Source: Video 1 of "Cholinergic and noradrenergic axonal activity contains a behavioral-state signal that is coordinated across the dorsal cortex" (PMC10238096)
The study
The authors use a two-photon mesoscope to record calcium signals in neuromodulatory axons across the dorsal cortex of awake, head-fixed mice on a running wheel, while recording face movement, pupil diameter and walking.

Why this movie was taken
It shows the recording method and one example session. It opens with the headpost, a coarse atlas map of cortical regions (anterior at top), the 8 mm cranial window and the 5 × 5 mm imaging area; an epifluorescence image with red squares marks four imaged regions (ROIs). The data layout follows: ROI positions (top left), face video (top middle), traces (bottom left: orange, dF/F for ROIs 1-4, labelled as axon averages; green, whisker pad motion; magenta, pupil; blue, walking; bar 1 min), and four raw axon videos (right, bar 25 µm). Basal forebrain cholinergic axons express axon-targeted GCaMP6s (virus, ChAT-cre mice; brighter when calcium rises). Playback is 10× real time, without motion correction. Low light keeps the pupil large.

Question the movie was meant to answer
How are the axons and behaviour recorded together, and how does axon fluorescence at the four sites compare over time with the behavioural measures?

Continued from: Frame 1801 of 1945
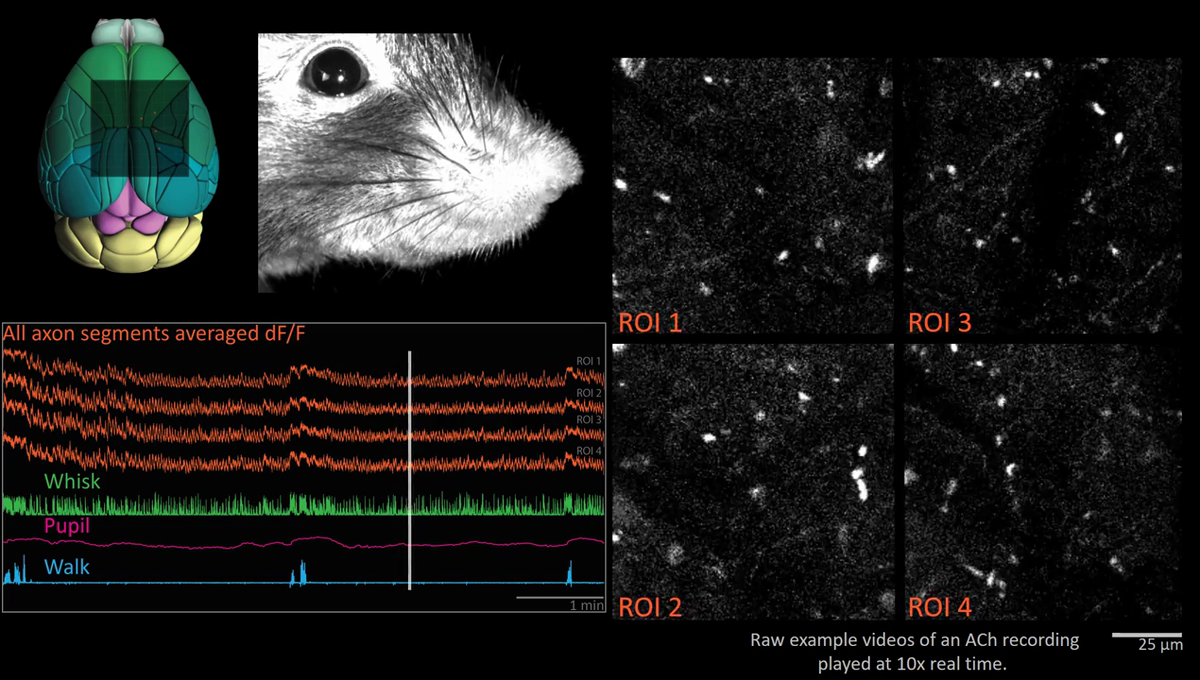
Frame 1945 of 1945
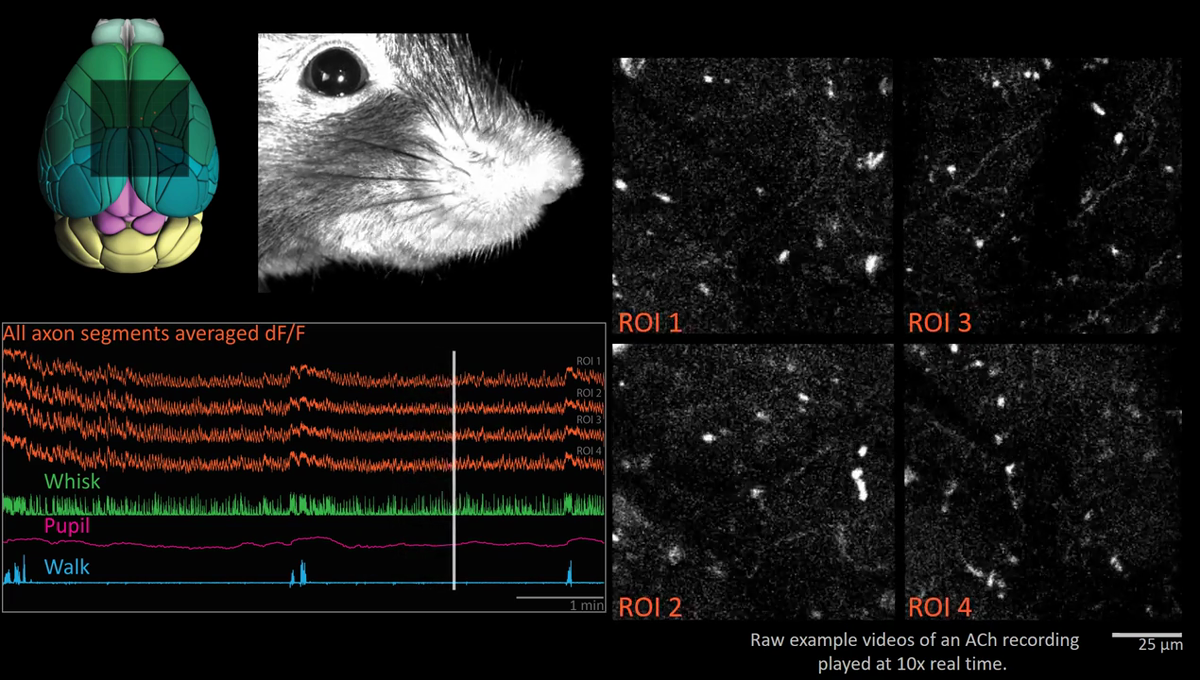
The cholinergic axons stay near their quiet floor for most of this roughly 30 s without walking, then brighten briefly as the movie ends. Thin branches remain sparse at all four sites until the last few seconds, when long axons appear most clearly in ROI 3, with fainter segments in ROIs 1, 2 and 4, vanish within a second, and return in the final second or two. Two short bursts of basal forebrain firing have probably reached these sites together, loading calcium and favouring a pulse of acetylcholine release each time. The averages show only ripple here, so the bursts are small beside the walking responses.

The face shifts modestly in the same second as the first brightening, after several still seconds, which fits the link to facial movement, but larger whisker pad movements earlier in this interval brought little response. Compact spots hold their places, but part of ROI 2's haze weakens as axons sharpen, so refocusing may contribute.

The raw video stops about 80 s before the third walk, whose response is known only from the traces. Across the session, timing is largely shared among sites, but one hemisphere's averages cannot separate common drive from branches of the same neurons.

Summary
Basal forebrain cholinergic neurons send branching axons into cortex. Their spikes admit calcium, which brightens axonal GCaMP6s and favours acetylcholine release. Fluorescence is therefore a delayed proxy for firing, not a transmitter measurement.

Session times are read from the traces and the 1 min bar. At the start, axon averages at all four sites were already high as the mouse whisked and walked in three bursts, until about 15 s. They then fell in waves, to about half by 25 s, and reached a floor roughly 80-90 s after walking ended. Small shared bumps continued without walking, including one about 17 s before the second bout.

Around 3 min 15 s, branches brightened at all four sites as the face moved and walking resumed. Calcium dipped between two bursts about 7 s apart, peaked again, then returned close to its floor within 20-25 s of the wheel stopping, while whisking stayed dense for most of that time. Raw video ended near 5 min 10 s with brief, weak brightenings. A third walk, near 6 min 25 s, appears only in the traces, with a smaller response at most sites.

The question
The method is shown clearly: frames 21 and 305 place the imaging sites, and frames 457 onward combine moving axons and face with whisking, pupil and walking on one timeline; frames 437-453 are a held image.

The comparison is largely answered for this session. The averages at all four sites rise and fall together, most strongly around walking (traces in frame 445; raw axons in frames 1401-1481), and sink during rest (frames 1077 and 1801). Even the small ripples between walks are shared (pairwise correlations about 0.6-0.95) and follow whisker pad motion within about a second (about 0.6-0.7). Pupil dilation starts near walking onset but peaks and fades later.

The movie samples one hemisphere in one session and the raw video lacks motion correction. The brain shifts by up to 2.7 µm during walking and settles back as the axons dim, so exact order, the slow decline and local differences remain uncertain.

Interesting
1. Axon calcium rose without walking (frames 801, 1317 and 1521), usually with facial movement. Compact bright spots did not flash with the axons, and in the companion movie axons carrying calcium-insensitive mCherry, in another animal, stayed within about 5% while GCaMP6s axons more than doubled. I am fairly confident that this is calcium. Motion-corrected axons aligned to whisking onsets would show which leads.

2. Calcium dipped between walking bursts (frames 1413-1433) while the tissue held one position, and a short rebound interrupted the later decline (frame 1521). The slow tail may combine movement-linked bursts with a slower arousal component, although slow tissue return runs in parallel with it. I am confident in the dip, less in the tail. A red structural marker in the same axons, or recording spikes from identified cholinergic neurons, would separate firing, clearance and focus.

3. The opening level was about two to three and a half times the second walking peak, although pupil size was nearly as large both times. Strong arousal before recording, the longer walk, or early bleaching could explain this. My confidence in a biological cause is low. Repeating the session start after a pause with the laser off would test it.

